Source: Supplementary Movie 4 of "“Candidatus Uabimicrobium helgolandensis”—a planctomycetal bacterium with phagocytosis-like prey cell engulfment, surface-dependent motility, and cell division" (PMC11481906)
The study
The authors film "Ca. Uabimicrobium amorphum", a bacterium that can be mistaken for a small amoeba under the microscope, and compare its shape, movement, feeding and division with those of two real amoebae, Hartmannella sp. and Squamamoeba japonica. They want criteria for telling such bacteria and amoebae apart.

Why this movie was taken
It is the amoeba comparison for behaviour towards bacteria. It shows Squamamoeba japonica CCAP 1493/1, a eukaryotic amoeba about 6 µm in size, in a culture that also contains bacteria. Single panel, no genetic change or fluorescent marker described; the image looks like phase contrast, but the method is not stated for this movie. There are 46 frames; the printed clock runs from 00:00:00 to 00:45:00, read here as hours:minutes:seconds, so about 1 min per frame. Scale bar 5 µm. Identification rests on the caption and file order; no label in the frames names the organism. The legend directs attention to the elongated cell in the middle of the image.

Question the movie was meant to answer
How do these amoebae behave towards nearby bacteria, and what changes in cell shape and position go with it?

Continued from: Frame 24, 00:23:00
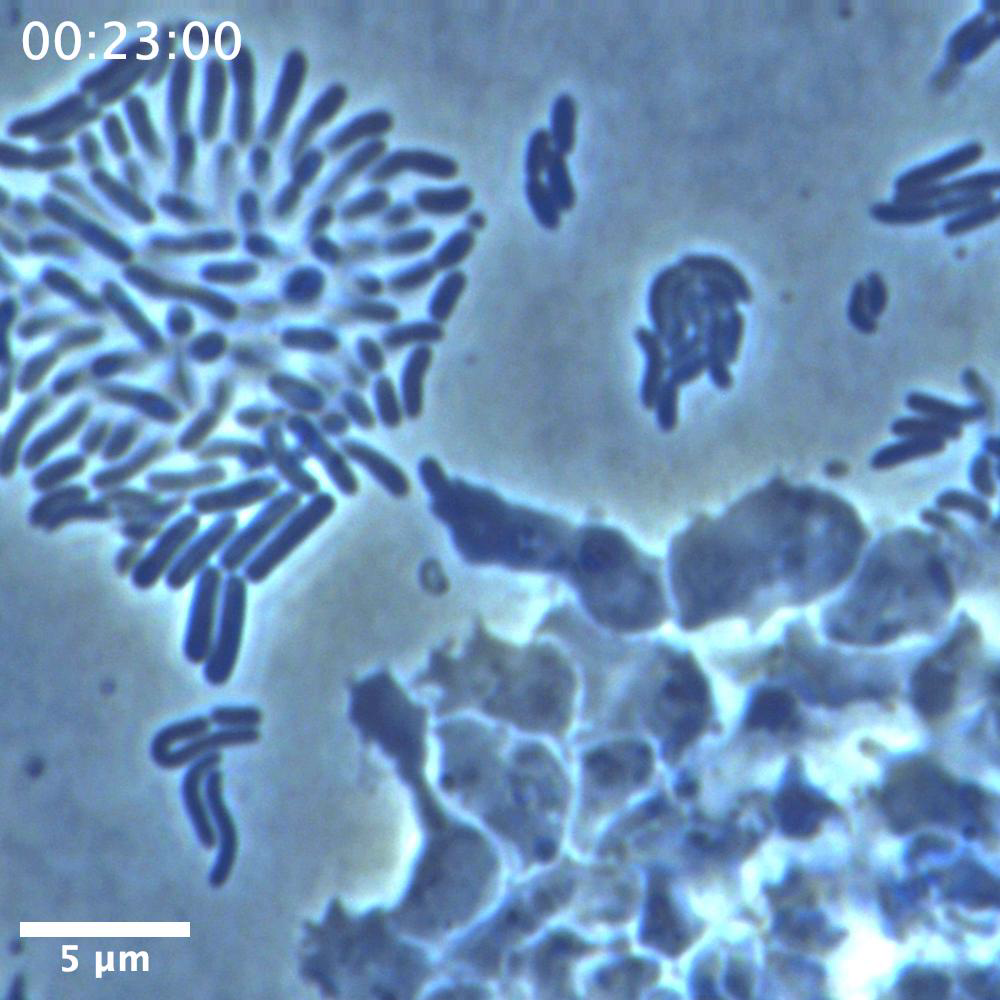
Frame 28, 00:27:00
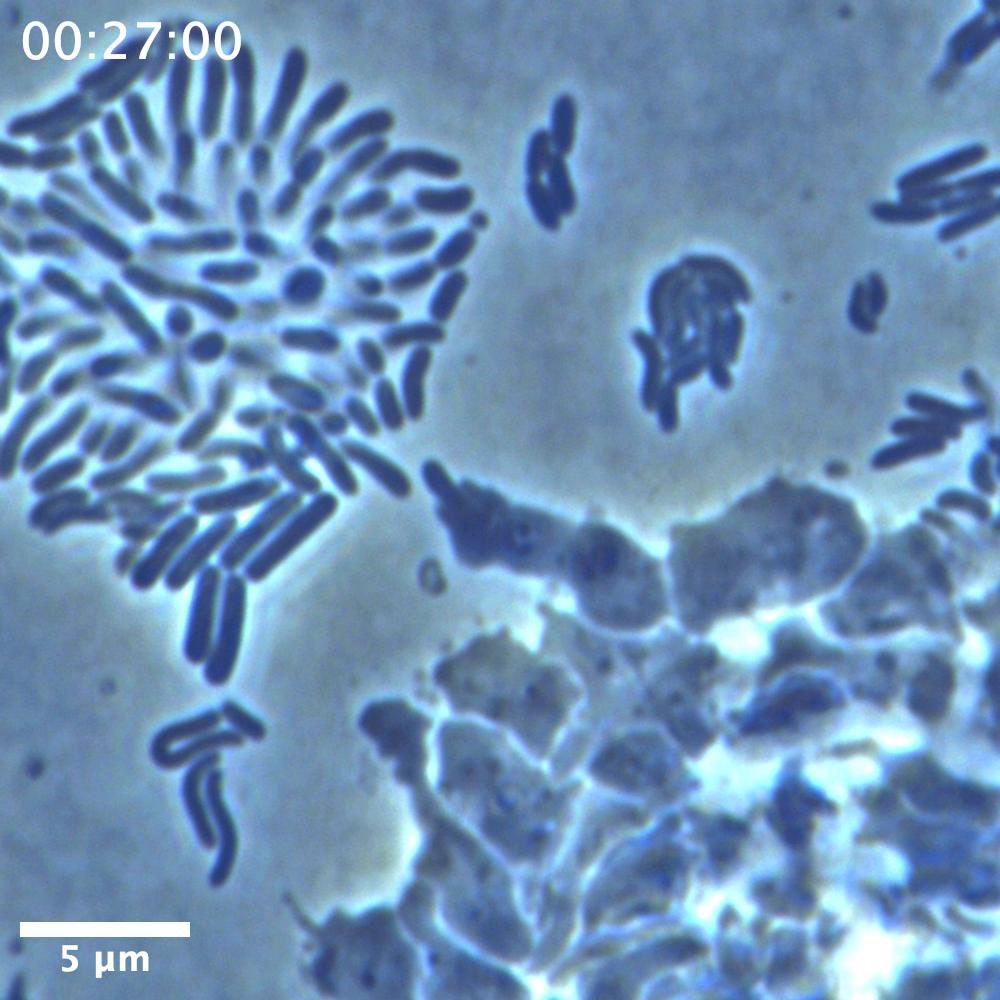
The central amoeba's feeding attempt has stalled. It draws the rod about 0.3 µm inward by 00:25:00, then loses it again: at 00:26:00 about 1.4 µm is exposed, and at 00:27:00 still about 1.1 µm, with the free end almost where it started. The amoeba's margin stands as angular shoulders on either side of the rod's base, with the rod traceable between them, so membrane and grip are probably slipping along the prey. That weakens my feeding reading: contact and traction are clear, uptake is not. The ring-like body near the neck persists, favouring a vacuole.

The broad neighbour sends a thin process toward the central cell at 00:24:00, bends it to about 2 µm at 00:25:00 and loses it by 00:27:00, probably transient actin bundles. The lower ragged cell keeps a similar thread. The stalked cell shrinks its knob as its inner body lengthens between neighbours, probably shifting cytoplasm inward.

The hooked rod's end segment swings outward but stays close, consistent with tethered daughters.

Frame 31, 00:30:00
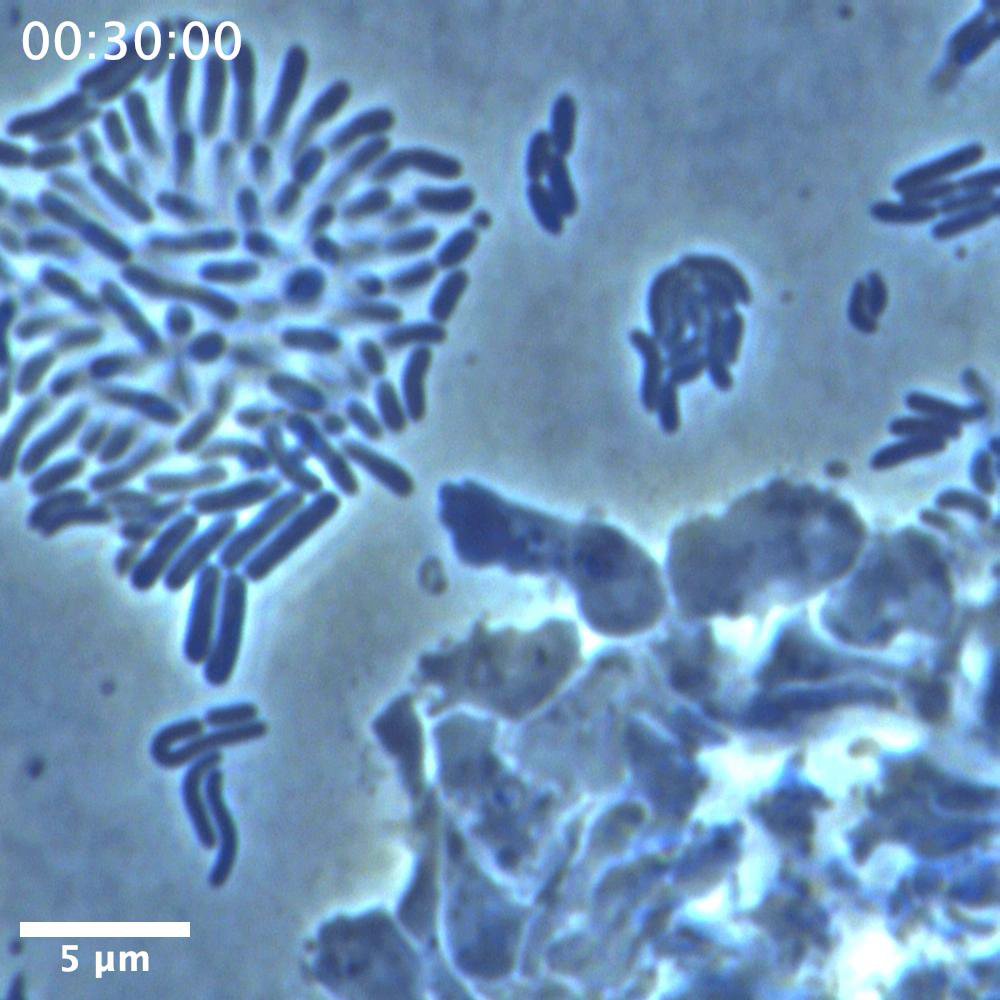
The central amoeba has broken the stall and probably engulfed most or all of its rod. The rod still projects at 00:28:00, but by 00:29:00 the outer end is a dense, blunt lobe, and at 00:30:00 no separate rod can be distinguished, only a small nub where it went in. The former free end moves inward by roughly 0.9 µm while the shoulders on either side hold their position, so the rod was mainly pulled in rather than overtaken by an advancing margin. Actomyosin traction with membrane closing at the rod's end would explain this. It restores the feeding reading I had weakened. The rod could still lie beneath the cell, and a sealed phagosome cannot be resolved. The rear stays anchored, and neighbouring rods barely move.

The cell below raises two spikes at 00:28:00, then loses them and extends sideways toward open ground, leaving space into which a thin, pale neighbour spreads. The stalked cell shrinks its knob, then flares it into an angular wedge, enclosing no rod.

The hooked rod's end segment swings to lie alongside the folded arm, again consistent with a flexible division-site link.

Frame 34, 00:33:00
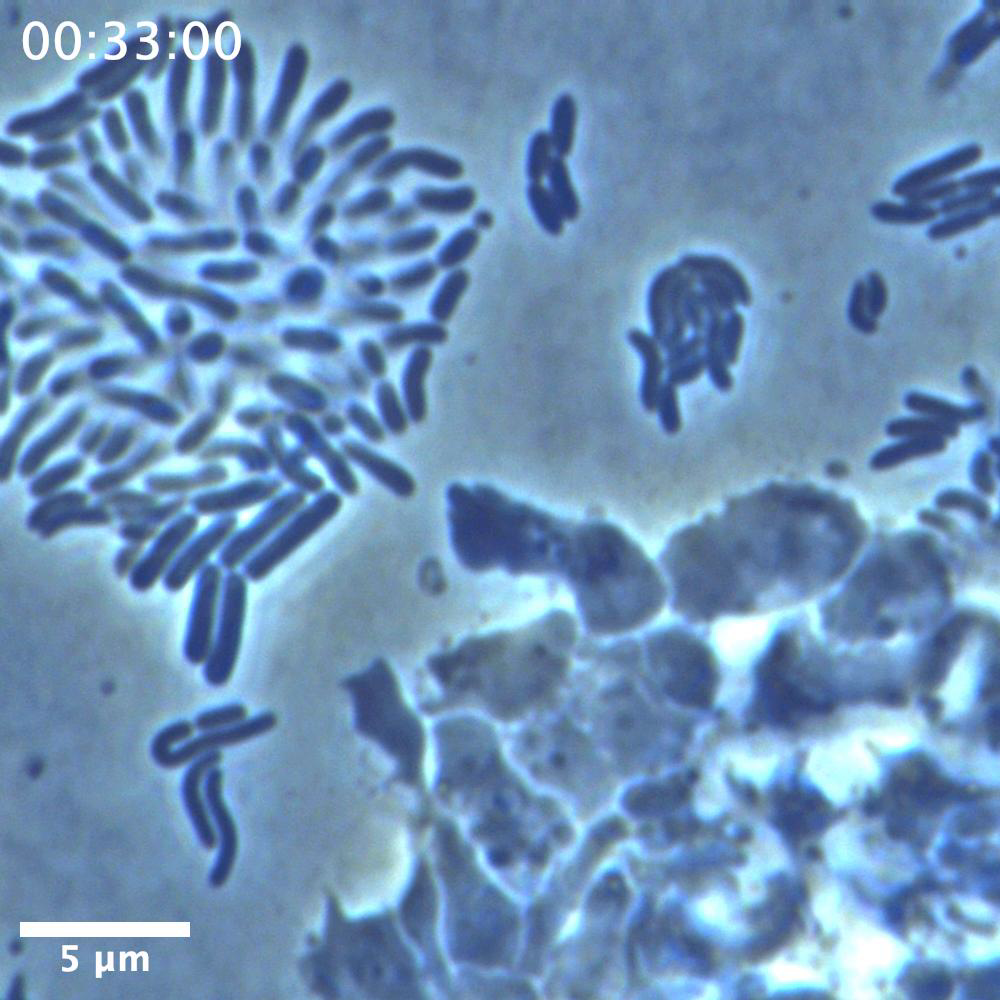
The central amoeba keeps hold of what it took in and is now consolidating, which strengthens the engulfment reading: no rod slips back out, unlike the earlier reversals. Its outer lobe shortens by roughly 0.3 µm and squares off into a broad, blunt front, while the rear stays in place. A dense nub still marks the corner where the rod entered; it could be the rod's last end or a point of the amoeba's own margin, so closure may not be complete. Probably cortical tension and actin remodelling spread the cytoplasm around the prey, although neither a rod nor a sealed phagosome can be made out inside. Behind the lobe, several pale vesicles and dark granules now crowd the neck, a sign of active vesicle traffic. The cell does not reach for another colony rod.

Spreading now dominates nearby. The stalked cell broadens its wedge into a pointed blade, moving about 1 µm into open ground, and the lower ragged cell raises a sharp spike in the last minute; neither touches bacteria. The pale cell flattens further, while a compact neighbour beside it rounds up. Deeper in, a cell gathers into a triangle by 00:32:00, then spreads again, so adhesion and contraction remain locally variable.

The hooked rod's folded arm opens slightly, with its end segment still beside it.

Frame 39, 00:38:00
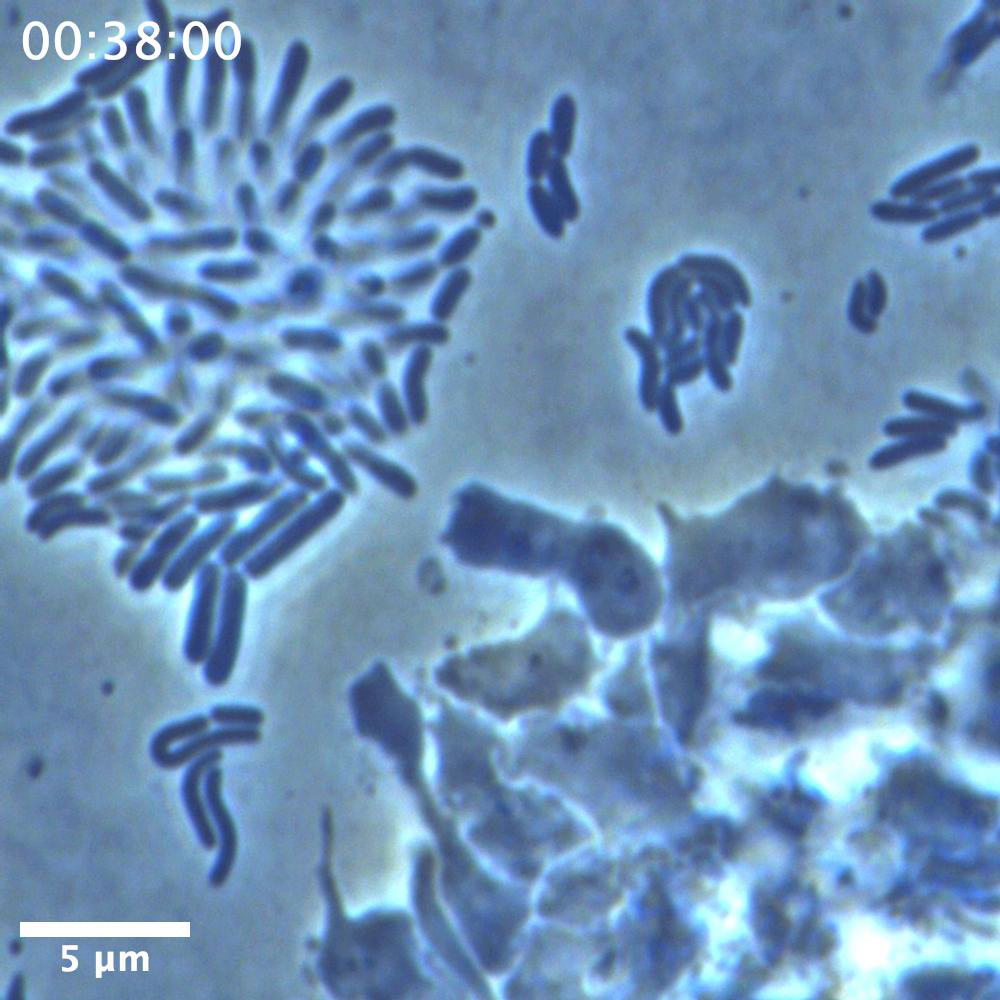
The central amoeba still holds its probable meal, about eight minutes after the rod disappeared, and a candidate food vacuole now emerges. The nub where the rod entered is still there at 00:34:00 and is lost by 00:36:00, leaving a smooth, blunt front and a fuller neck. A pale vacuole of about 0.8 µm shows behind the front at 00:34:00–00:35:00, then fades, while the neck granules move into the inner half. At 00:37:00 a dense round body about 0.7 µm wide bulges from the back of the outer lobe, and by 00:38:00 it lies clear of the lobe, toward the neck. Its timing and origin fit a phagosome carrying the prey, but an unrelated vacuole is possible and digestion is not visible. Probing restarts too: a knobbed process and a pointed corner at 00:37:00 shrink to small points by 00:38:00, reaching no rod.

Other amoebae extend single spikes without touching bacteria. The lower ragged cell's spike grows, shortens around 00:36:00, then reaches about 3 µm, while the broad neighbour projects a curved one of about 1.5 µm at 00:37:00 that has shortened a minute later. Bundled actin probably grows and collapses in each. The stalked cell smooths its blade into a blunt lobe on a longer stalk.

The compact neighbour flattens out of view as a narrow wedge of cell spreads beside it. The cell below the central one gathers into a spindle.

The hooked rod's arm folds in by 00:34:00 and stays.

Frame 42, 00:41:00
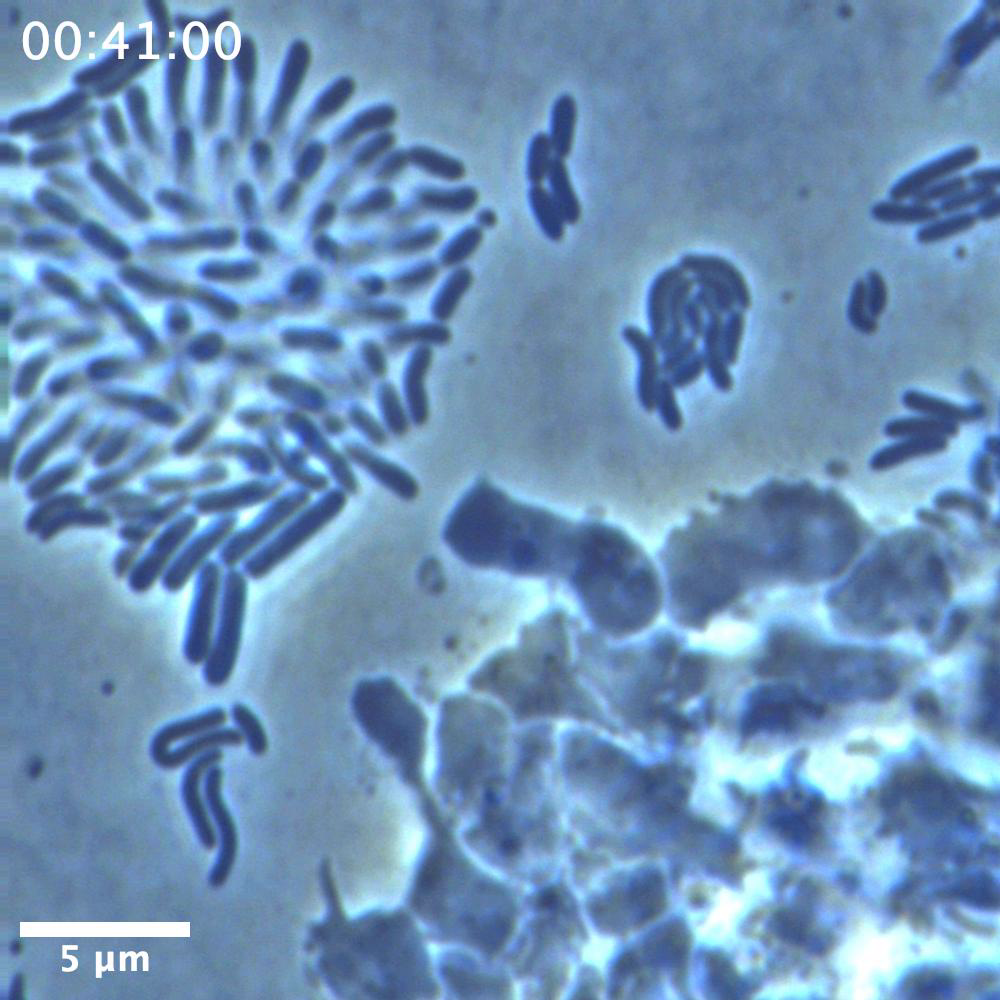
The central amoeba keeps probing without feeding again, and no rod comes back out, so apparent retention reaches about 11 minutes. Its outer end squares off at 00:39:00, puts out several short points by 00:40:00 and smooths to one by 00:41:00, while the rear stays anchored. Probably small actin protrusions form and collapse within a minute. The dense round body that left the outer lobe settles near the neck and stays about 0.7 µm wide. That persistence fits a food vacuole, although its contents cannot be identified.

The broad neighbour loses its spike and forms a scalloped margin, which smooths and re-forms, probably through many short protrusions. The cell below the central one pulls its outer tip in about 1.3 µm by 00:39:00 and becomes triangular, while thin cells beside it spread into the gaps, restoring close packing. The lower ragged cell's spike halves to about 1.5 µm in the last minute. The stalked cell rounds its lobe as its inner body broadens.

The hooked rod's end segment swings sharply outward in the last minute but remains close, far from any amoeba.

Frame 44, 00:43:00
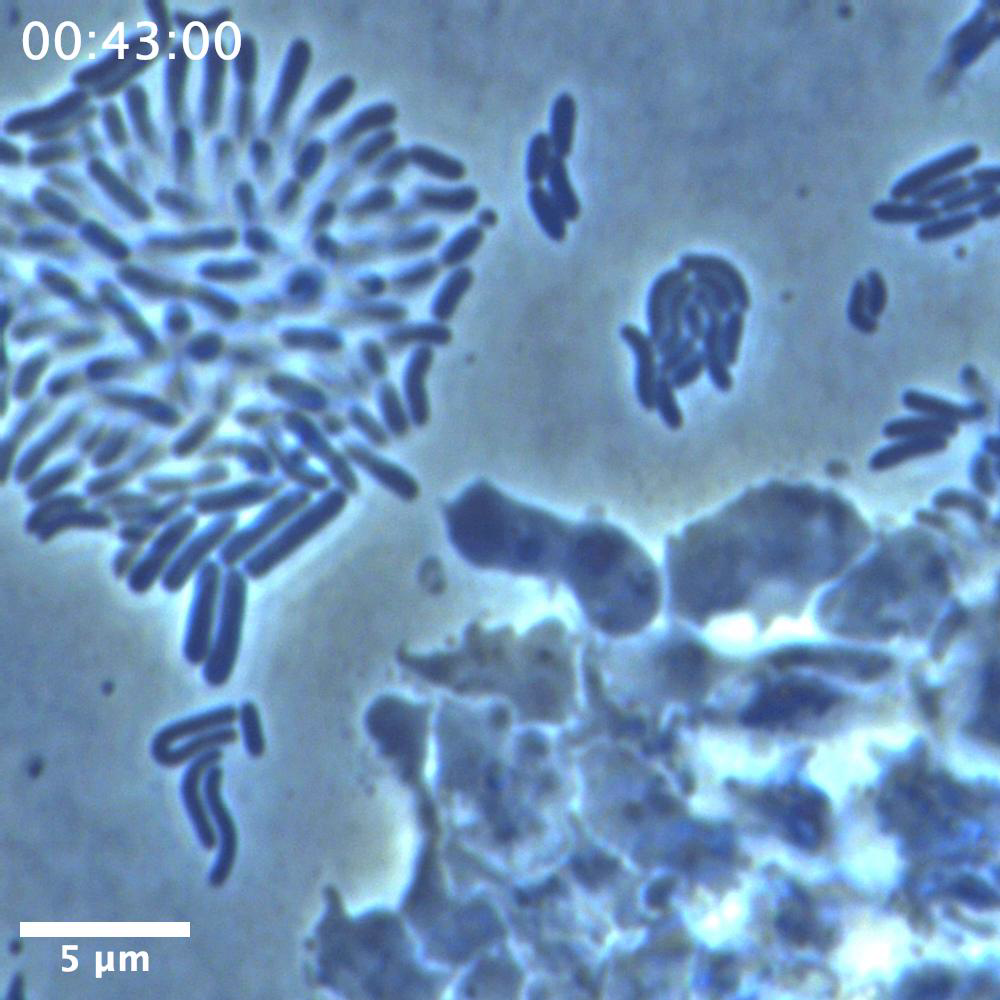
The central amoeba stays quiet and anchored, forming only a small point on its outer corner nearest the colony by 00:43:00. No rod emerges and no other is touched, extending apparent retention to about 13 minutes. The round body near its neck persists, and the dense body in its inner half is compact again, still either nucleus or vacuole.

Spreading shifts to the cell below, which reverses its recent retraction: it advances a ragged front by 00:42:00, then draws this into a pointed process, reaching about 2 µm farther into open ground without meeting a rod. Renewed actin growth and adhesion probably drive this. The broad neighbour loses its scallops, probably as short protrusions collapse.

The stalked cell shrinks its knob while its inner body narrows and its stalk lengthens, probably moving cytoplasm deeper into the crowd. The lower ragged cell reduces its spike to a short horn. Deeper in, one cell thins to a sliver and some close-fitting boundaries break up.

The hooked rod's end segment swings on in the same direction until it stands across the hook's open end.

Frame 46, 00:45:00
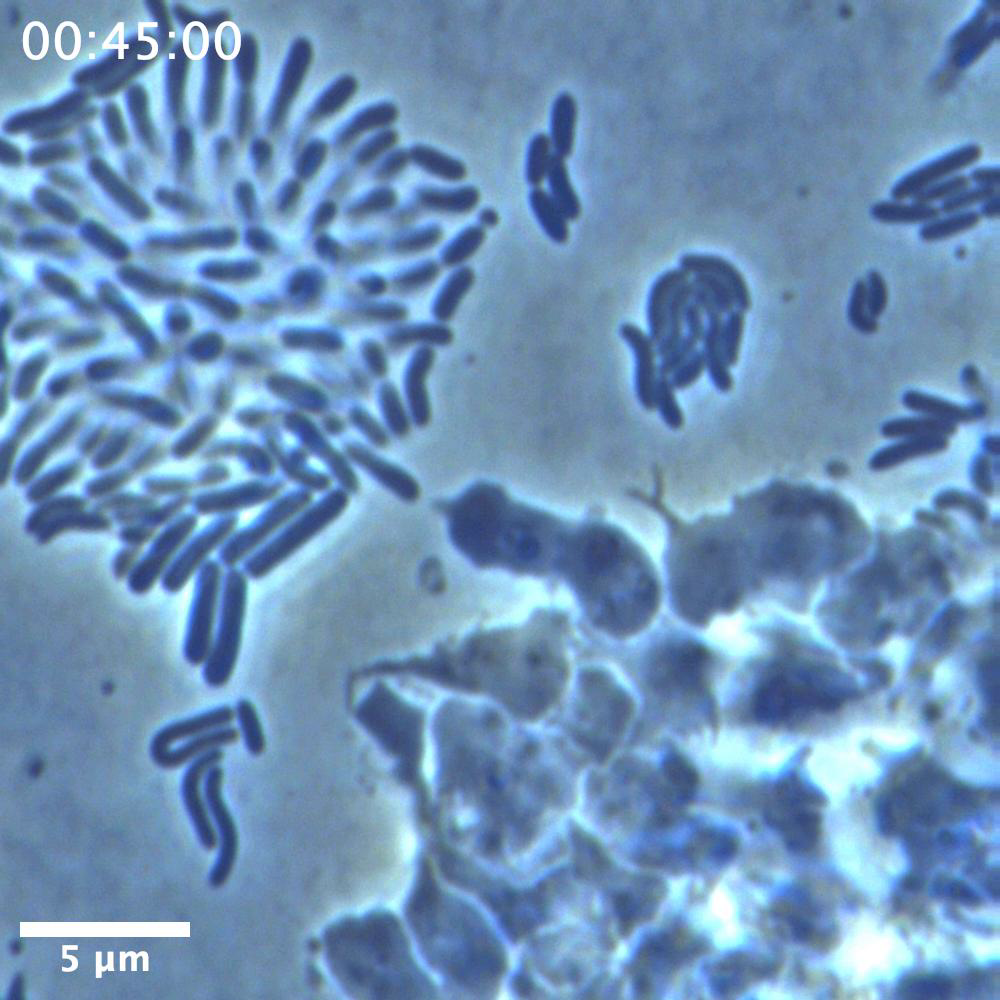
The central amoeba ends the movie anchored, with its probable meal retained for about 15 minutes. It sharpens one short point toward a colony rod but stops about half a micrometre short of it. Near its neck the dense round body now has a pale rim and small pale vesicles beside it, which favours a food vacuole over a nucleus, though its contents remain unknown.

The broad neighbour grows a thin process at 00:44:00 that becomes a forked thread reaching about 1.7 µm by 00:45:00, probably actin-supported. The cell below lengthens its point by about 1 µm in the first minute, then hooks the tip around the stalked cell's squared-off lobe. The lower ragged cell absorbs its horn and smooths. Deeper in, a sliver-like cell shortens as its dense neighbour spreads, and close-fitting boundaries re-form.

Colony rods have not held still over the whole movie: the rod next to the missing one ends about 0.5 µm from where it began, and a nearby pair has swung one end about 1.4 µm, probably pushed by growth. The one likely feeding event thus involved contact, reversible pulling and local lobe remodelling, with little travel; shape change alone did not signal feeding, and final internalisation remains unproven.

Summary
*Squamamoeba japonica* feeds here, probably, by seizing a rod within reach and pulling it in end-first. Actin-driven protrusion, adhesion and contractile pull would explain this; none is labelled. The central amoeba, anchored in a crowd of other cells, is probing by 00:03:00, smooths by 00:05:00, and brings a pointed corner to a colony rod by 00:12:00–00:13:00. It grips the rod's end by 00:15:00–00:16:00 and draws it in about 1.1 µm by 00:20:00. The rod slips back at 00:19:00, 00:21:00 and 00:26:00. By 00:30:00 no separate rod remains visible, and a nub at its entry point is gone by 00:36:00. A dense round body leaves the outer lobe at 00:37:00–00:38:00 and stays near the neck to the end, perhaps the food vacuole. The amoeba keeps its place throughout.

Neighbouring amoebae spread, retract and raise transient spikes without visibly taking prey. The bacteria keep growing: several rods split, some isolated cells enlarge by up to about a quarter, and a pair near the feeding site swings one end by about 1.4 µm.

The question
The movie answers it partly. One amoeba clearly contacts a colony rod (00:13:00–00:16:00), pulls and loses it repeatedly (00:16:00–00:27:00), and probably engulfs it (00:28:00–00:30:00, closing perhaps as late as 00:36:00). The authors' legend calls the event phagocytosis, and the frames fit that. Angular points accompany contact, tapering accompanies pulling, and a blunt lobe follows. In the final pull the margin beside the rod does not advance while the rod moves in about 0.9 µm, so traction contributes more than reaching. The rear barely moves. Complete internalisation and digestion are not shown, since the rod could lie beneath the cell. With one event, and many spikes elsewhere touching no prey, the movie cannot give a feeding rate or preference.

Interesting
1. Prey capture is slow and reversible for over ten minutes. *Dictyostelium* completes uptake of a yeast in about 2.5 minutes and loses about one in five (PMC7416115), and the same study found elongated targets harder to take up when cup control was disturbed. Rod shape, weak grip or resistance from neighbouring rods could each explain the delay; slippage is well supported, its cause is not. Test it with an actin inhibitor, membrane dye and fluorescent rods, comparing isolated with colony-bound prey.

2. The central cell holds several bodies that should be kept apart. A pale vesicle moves between neck and outer lobe early on, and a granule-ringed body near the neck, present before the rod disappears, breaks up or moves inward by 00:36:00. The dense round body, about 0.7 µm wide, appears only after uptake, out of the lobe that took the rod. It is the best candidate phagosome, though a whole 2.4 µm rod would have to be bent, seen end-on or partly digested to fit. The larger dense body in the inner half is more likely the nucleus. My confidence is moderate on timing, low on identity. DNA and acidic-compartment dyes would separate these.

3. Colony rods near the amoeba rotate steadily, by about 0.5 µm at one end at 00:13:00, before firm grip. Growth probably pushes them outward, perhaps bringing prey to a stationary grazer. I am fairly sure of growth, unsure of any benefit. Compare amoeba-free colonies, and growing with growth-arrested prey.

